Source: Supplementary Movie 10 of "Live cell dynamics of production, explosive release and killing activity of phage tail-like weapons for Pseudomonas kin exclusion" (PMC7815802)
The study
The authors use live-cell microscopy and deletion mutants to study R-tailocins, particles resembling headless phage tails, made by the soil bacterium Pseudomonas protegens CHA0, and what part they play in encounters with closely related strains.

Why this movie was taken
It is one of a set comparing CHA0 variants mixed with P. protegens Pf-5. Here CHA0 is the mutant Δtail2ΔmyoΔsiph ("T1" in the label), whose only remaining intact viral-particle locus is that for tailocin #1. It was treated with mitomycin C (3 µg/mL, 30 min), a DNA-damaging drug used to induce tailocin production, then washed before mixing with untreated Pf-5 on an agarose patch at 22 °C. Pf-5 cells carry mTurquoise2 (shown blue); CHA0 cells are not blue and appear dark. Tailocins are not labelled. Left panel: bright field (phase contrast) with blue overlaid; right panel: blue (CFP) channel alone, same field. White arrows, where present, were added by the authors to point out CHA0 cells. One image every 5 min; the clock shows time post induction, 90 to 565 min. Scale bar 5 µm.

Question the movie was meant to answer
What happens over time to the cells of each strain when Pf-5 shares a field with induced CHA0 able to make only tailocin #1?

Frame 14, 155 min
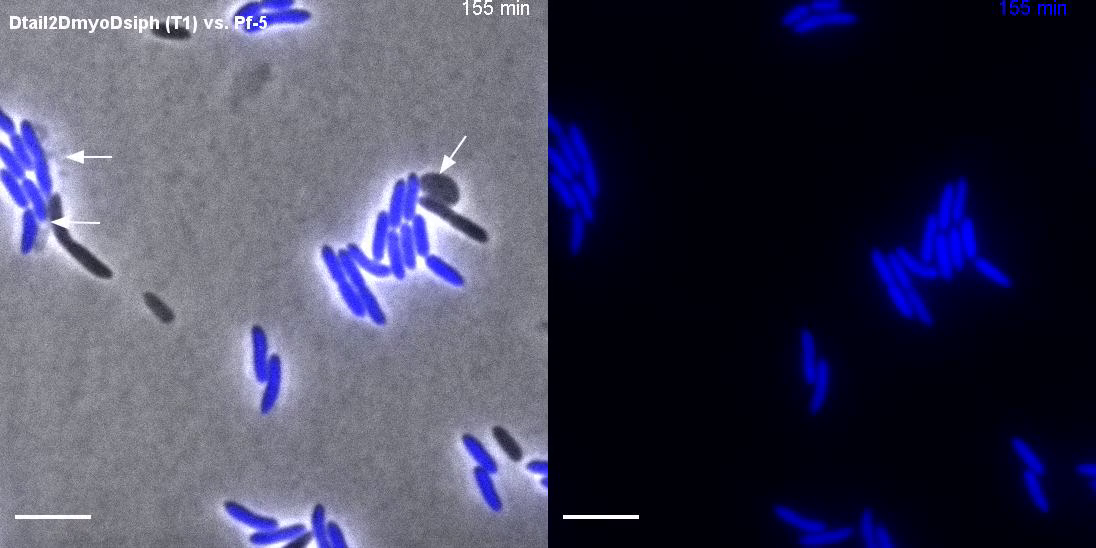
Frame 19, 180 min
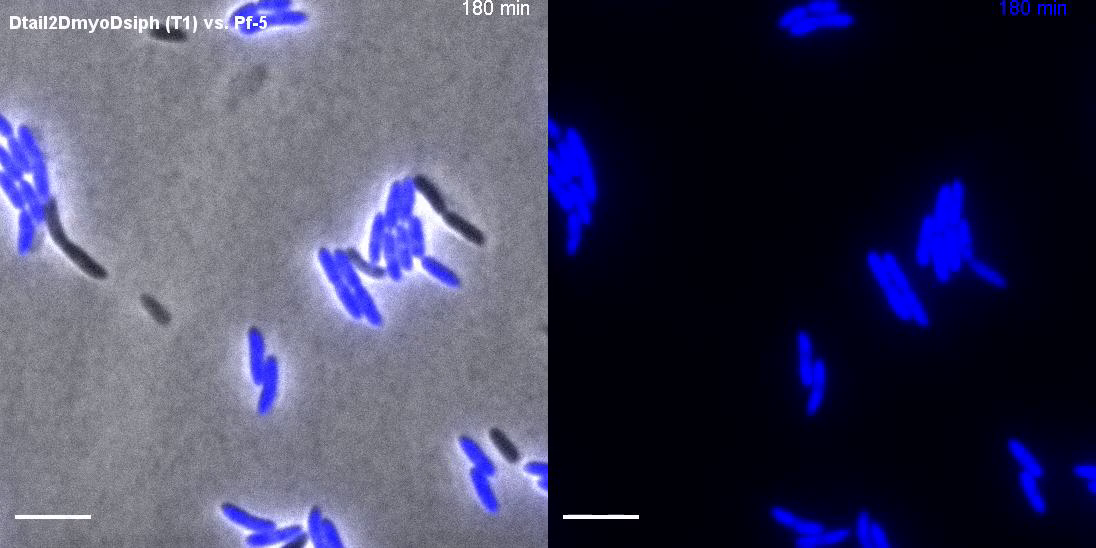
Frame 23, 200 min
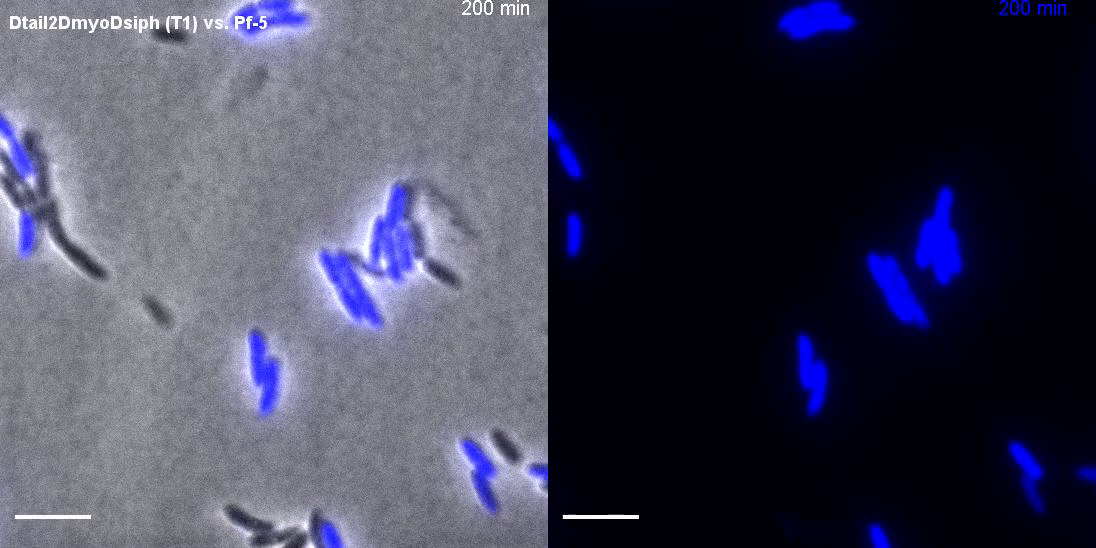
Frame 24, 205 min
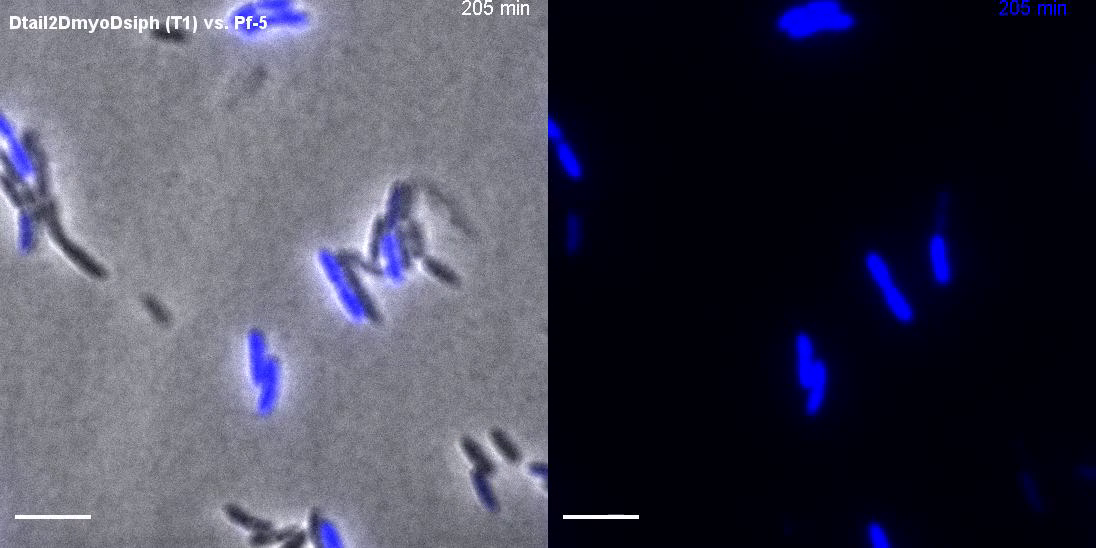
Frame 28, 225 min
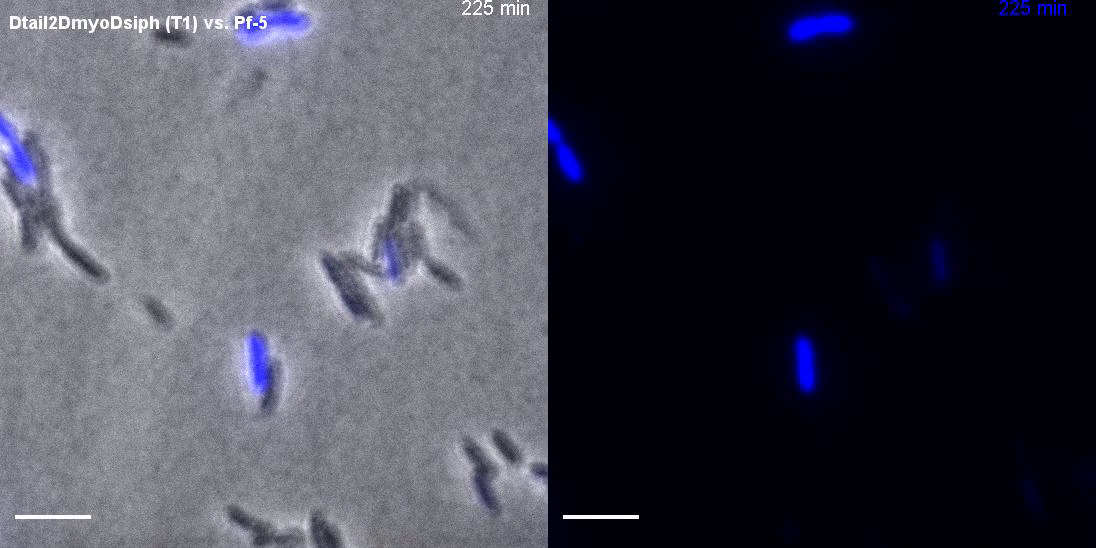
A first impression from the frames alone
Pf-5 stops growing across the field at about the time CHA0 bursts, but keeps its cytoplasmic protein for 25 min to nearly 3 h. Seen: the separate pair enlarges strongly from 90 to 130 min and barely at all from 155 to 175 min. Leakage is first seen at 180 min, and one rod of this pair stays bright until 315-325 min. Known: tailocins in other systems dissipate membrane potential quickly. Inference: growth arrest reports early de-energising, and protein loss is a separate, later and widely scattered event. Scoring death by fluorescence loss would then misdate the lethal event by up to hours. A shared response to lysate, or producers outside the field, could also cause the arrest.

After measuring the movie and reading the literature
Struck bacteria stop growing before they leak
When nearby cells burst and release killer tailocin #1, many sensitive bacteria (9 of 12 small colonies in the better movie) stop enlarging at about that time but hold their fluorescent protein for roughly 20 minutes to 3 hours, so leakage is a late sign of being hit.

When CHA0 cells burst and release tailocin #1, do sensitive Pf-5 cells stop growing at once but leak much later? Partly. No voltage dye, particle-free lysate or regrowth test exists here, so the order of events is seen in counted groups while its cause is untested.

In this movie one of four resident groups stops cleanly. The separate pair enlarged at 0.5-0.7 per hour, then not at all from 150 to 170 min; one cell leaked at 225 min, the other at 315-325. The lower-right pair still gained 0.25 per hour, and the two other groups cannot be read cleanly. A refocus at 145-150 min falls on the break itself, so the stop is dated only to 145-155 min.

Movie 12, the same strains in a wider field, is the better test. Four producers burst between 95 and 115 min. Between 110 and 120 min nine of twelve Pf-5 microcolonies changed area by -11% to +2%, while three gained 4-6% in the same frames. Leakage in the nine ran from about 120 to about 280 min. Against this, three fitted breaks (90-92.5 min) precede the first burst in view, a focus change near 100 min blurs timing, colony D later regrew, and one cell of colony B stayed lit to 475 min.

In Movie 11, where CHA0 makes only tailocin #2, Pf-5 grew on through bursts, though slowing from 0.73 to 0.59 per hour. That argues against drug carry-over, light and general lysate toxicity without fully excluding the last. Movies 7 and 9 were viewed, not measured.

The likeliest reading is an early injury that halts growth and a later, cell-by-cell failure of the envelope. Purified tailocin #1 removed about 99.9% of colony formers by 15 min, which fits. That the injury is depolarisation is borrowed from other systems; one arrested colony even brightened relative to a growing one, which needs late fluorophore maturation if metabolism had collapsed.

The paper describes killing as lysis; in the parts read it does not report the arrest. Its Supplementary Fig. 4b, made from this movie, draws the bright rod as live at 260 min, about 110 min after it stopped growing. The nearest paper opened, PMC8092213, measures redox loss and permeability after tailocin at set times. What is left as new is the interval and its spread: timed in two cells here and at colony level in Movie 12. It warns that leak counts in short recordings may miss struck cells.

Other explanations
1. General lysate toxicity or stress signal: against, Movie 11 and the patchy Movie 12 response; open because a particle-free lysate was never filmed, and Movie 11 did slow a little. About 12%.
2. Mitomycin carry-over, nutrient limitation, light damage: against, shared by Movie 11 and by colonies J-L in the same field. About 6%. Late slowing in Movies 9 and 11 probably is limitation or crowding.
3. Focus or segmentation artefact: refocusing coincides with the break in Movies 10 and 12, but growing and stopped colonies separate within the same frames. About 7% for the whole effect; it does limit timing.
4. Dose: few hits arrest, more hits leak. Compatible with the scatter; a variant of the best explanation, untested.

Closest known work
Nearest opened: PMC8092213 (passages). P. syringae pv. phaseolicola tailocin largely abolishes redox activity and permeabilises cells, by dyes at set times. Same: metabolic loss and permeability treated as separate readouts. Differs: no growth-versus-leak time course in single cells in the passages read. It cites Kaziro & Tanaka 1965 (pyocin inhibits macromolecular synthesis) and Uratani & Hoshino 1984 (pyocin R1 inhibits transport, depolarises), known to me here as titles only.
PMC7815802 (source, opened): fast CFU loss and later lysis shown separately.
PMC12904277 (opened, passages): Dickeya tailocins puncture Pseudomonas, by electron microscopy; no live timing in what I read.
PMC12694933, PMC6116203 (abstracts only, not opened): R-pyocins kill by depolarising.
Left as new: only the measured interval between growth stop and protein loss on agarose, and its spread.

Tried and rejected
'All resident cells stop': rejected (3 of 4 Movie 10 groups not cleanly at zero; 3 of 12 Movie 12 colonies grew on). CFP gain as proof of continuing synthesis: rejected (clipping, refocus, frame-wide brightness jumps in Movie 12, maturation). Left-group phase area as growth: rejected, CHA0 bursts inside. Exact timing of arrest against burst: rejected, refocusing in both movies. Movies 7 and 9 as repeats: not used, growth not measured; in Movie 7 the bright survivors may still be growing slowly by eye, in Movie 9 CHA0 also stops late.

